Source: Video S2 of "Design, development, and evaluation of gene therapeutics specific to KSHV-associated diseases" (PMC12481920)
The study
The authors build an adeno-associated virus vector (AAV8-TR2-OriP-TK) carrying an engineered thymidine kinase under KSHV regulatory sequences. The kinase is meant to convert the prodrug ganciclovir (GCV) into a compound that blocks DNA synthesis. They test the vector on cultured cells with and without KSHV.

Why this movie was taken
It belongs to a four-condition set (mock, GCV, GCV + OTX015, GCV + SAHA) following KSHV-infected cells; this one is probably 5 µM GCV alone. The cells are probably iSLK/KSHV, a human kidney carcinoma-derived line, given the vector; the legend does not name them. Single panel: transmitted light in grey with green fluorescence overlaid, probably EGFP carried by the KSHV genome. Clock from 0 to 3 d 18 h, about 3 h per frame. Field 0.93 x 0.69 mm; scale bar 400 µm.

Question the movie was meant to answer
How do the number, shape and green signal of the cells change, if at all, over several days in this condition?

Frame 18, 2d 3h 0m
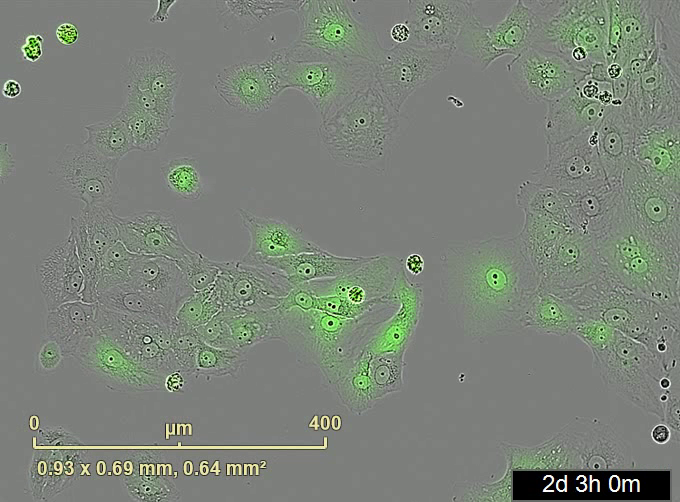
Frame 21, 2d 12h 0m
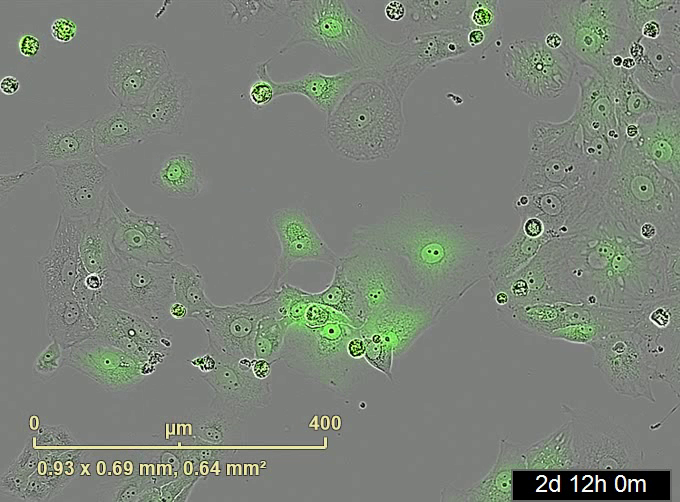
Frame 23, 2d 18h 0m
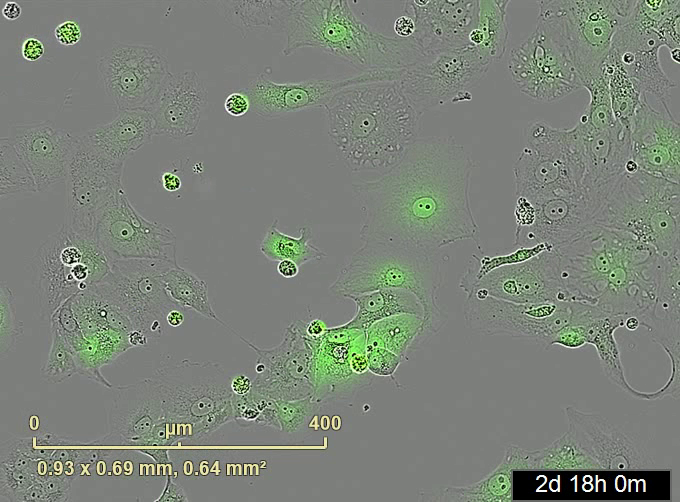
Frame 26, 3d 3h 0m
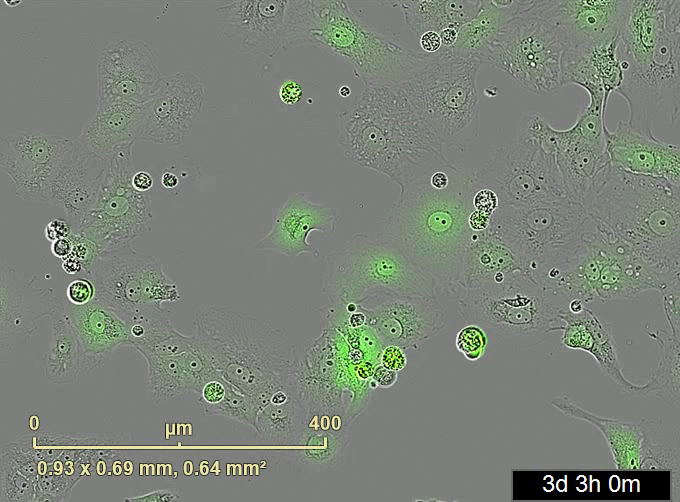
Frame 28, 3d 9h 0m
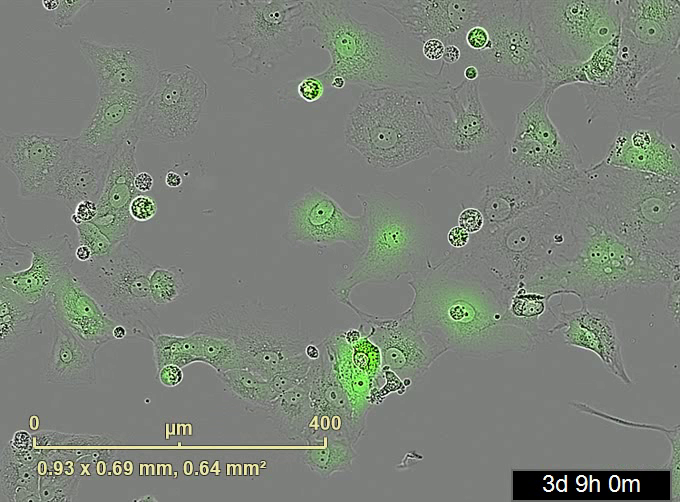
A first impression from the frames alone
An enclosed corpse seems to lose EGFP while nearby loose corpses keep it. Seen: a granular EGFP-positive body meets the cluster near 51 h. By 57-60 h a granular body lies inside a host outline, and from about 63 to 75 h it looks pale, while loose bodies touching the same cell stay strongly EGFP-positive. Known: EGFP is quenched by acid and degraded in lysosomes. Inference: the body may have been engulfed and entered an acidifying compartment. This is stronger evidence for engulfment than overlap alone, and suggests that epithelial cells under treatment digest infected neighbours and their viral DNA. Identity across the 3 h gaps is inferred, and many loose corpses are also weak.

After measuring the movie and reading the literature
Dark granular body inside a glowing cell
In one cell, a granular body without green glow sits inside the brightly glowing cell for about 18 hours and is probably the remains of a swallowed neighbour, but the movie cannot show that swallowing removed its glow, because dead bodies lying free sometimes lose theirs just as fast.

The tests that would settle this claim, a z-stack, a lysosome marker, a pH-stable second colour and a block of acidification, cannot be run on this movie. The one that could be run, following one body's EGFP through entry, came out against a clean decline: 80, 52, 52, 72, then 29, with host light included. Between 60 and 63 h the pale body is about 30 px from the earlier profile, and a new green loose body appears nearer to it, so the two may have been swapped.

What is seen is still real. In one cell, a granular body about 20 um across sits beside the nuclei from 63 to 81 h. The overlay adds green to grey, so I measured unclipped mid-grey pixels. The body reads 24-43 in frames 22-27 while the surrounding cell reads 91-109; at frame 28 the contrast is weaker and depends on centring. A blind search finds this object and no other in the movie, and also finds the smooth vacuoles in the SAHA movie.

Does the hole mean the body is inside? Probably. A loose, EGFP-poor corpse that crosses another green cell at 78-81 h lets the host's light through, with a ratio of 0.92, and is loose again in the next frame. That is a single control. An internalised cell remnant is my best reading at about 60%; a vacuole or lysosomal cluster made by the host is the main rival at about 25%.

The more interesting step, that enclosure removed the EGFP, is not established. Free corpses are not a stable reference: 3 of 14 that began bright lost their EGFP between consecutive frames, one of them alone on bare substrate. Leakage on membrane failure is the simplest account of those (inference), and the same event before uptake would give a pale enclosed body without acid. Most of the other tracked free corpses stayed bright, two of them for 18 h, so loss by digestion remains possible, at about 20%.

In the text, figures and supplement I read, the paper uses the videos for growth inhibition, plots whole-field GFP, shows apoptosis and explains bystander killing by gap junctions; I found no engulfment. Uptake of dead cells by kidney-type cells (PMC6695441), eGFP quenching in phagosomes (PMC11024195) and entosis in adherent carcinoma cells (PMC5624876) are published. What remains new is only the setting: one probable case, of unproven cause, in KSHV-infected cells under this therapy.

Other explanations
1. A host-made vacuole or lysosome/autophagosome cluster excludes EGFP, about 25%. For: EGFP-dark vacuoles form in the SAHA movie, and granular vesicle clusters occur in other cells here. Against: those vacuoles are smooth and empty, this body is granular, and a corpse-like profile precedes it nearby.
2. An EGFP-poor corpse in a deep pocket on, under or between cells, about 12%. For: 3 of 14 bright free tracks lost their EGFP in one interval, so a dark corpse needs no engulfment. Against: the one dim corpse seen over a green cell makes no hole (n = 1).
3. Display artefact, about 3%. Against: mid-grey pixels only, additive overlay; bright bodies in the same frames stay green.
Cutting across these, an identity switch at frames 21-22 (the earlier profile becomes the green loose body), roughly 35-40% likely.

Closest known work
Nearest: PMC6695441 (passages opened): all 21 normal tissue cell lines tested, including kidney-derived ones, take up dead cells. Same: non-professional uptake in kidney-type cells. Differs: no herpesvirus or TK/GCV; necrotic cells were added. What is left as new: only the setting, one probable case in TK/GCV-treated KSHV cells.
PMC11024195 (passages opened): mCherry-eGFP in apoptotic cells; eGFP is quenched in acidic phagosomes, blocked by chloroquine or bafilomycin. Same: corpse EGFP loss as a digestion signal. Differs: microglial phagocytes and a pH-stable second colour.
PMC5624876 (passages opened): staged entosis in adherent A431 and MCF7; 9 of 13 inner cells degraded, 4 exited. Same: shrinking remnant in a vacuole, and an exit route. Differs: live-cell invasion, no treatment.
PMC8720079 (abstract opening only): membrane perforation in secondary necrosis, a lead for EGFP leakage from free corpses.
PMC10837083 (abstract opening only): epithelial efferocytosis of bacteria-infected neighbours.
From memory, an untested lead: early TK/GCV reports of uptake of apoptotic vesicles by neighbouring tumour cells. Searches for this, for KSHV cell-in-cell and for herpesvirus DNA transfer by corpses gave no direct match.

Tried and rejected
Display clipping as cause: rejected. Duplicate frames: only frame 32 repeats. Blind hole search for further cases: one object in the main movie; vacuoles, gaps, dim cells or uncertain textures elsewhere. Loose corpses as a stable EGFP reference: rejected. The set of 39 textured bodies as an overlying-corpse control: rejected after viewing, as most are nuclei or live-cell texture and the corpses in it are mostly bright; replaced by the single dim overlying corpse. A fourth abrupt loss, in mmc4 frames 24-25: a tracking error. A clean EGFP time course from frame 18: rejected. Fate after frame 28: not traceable.

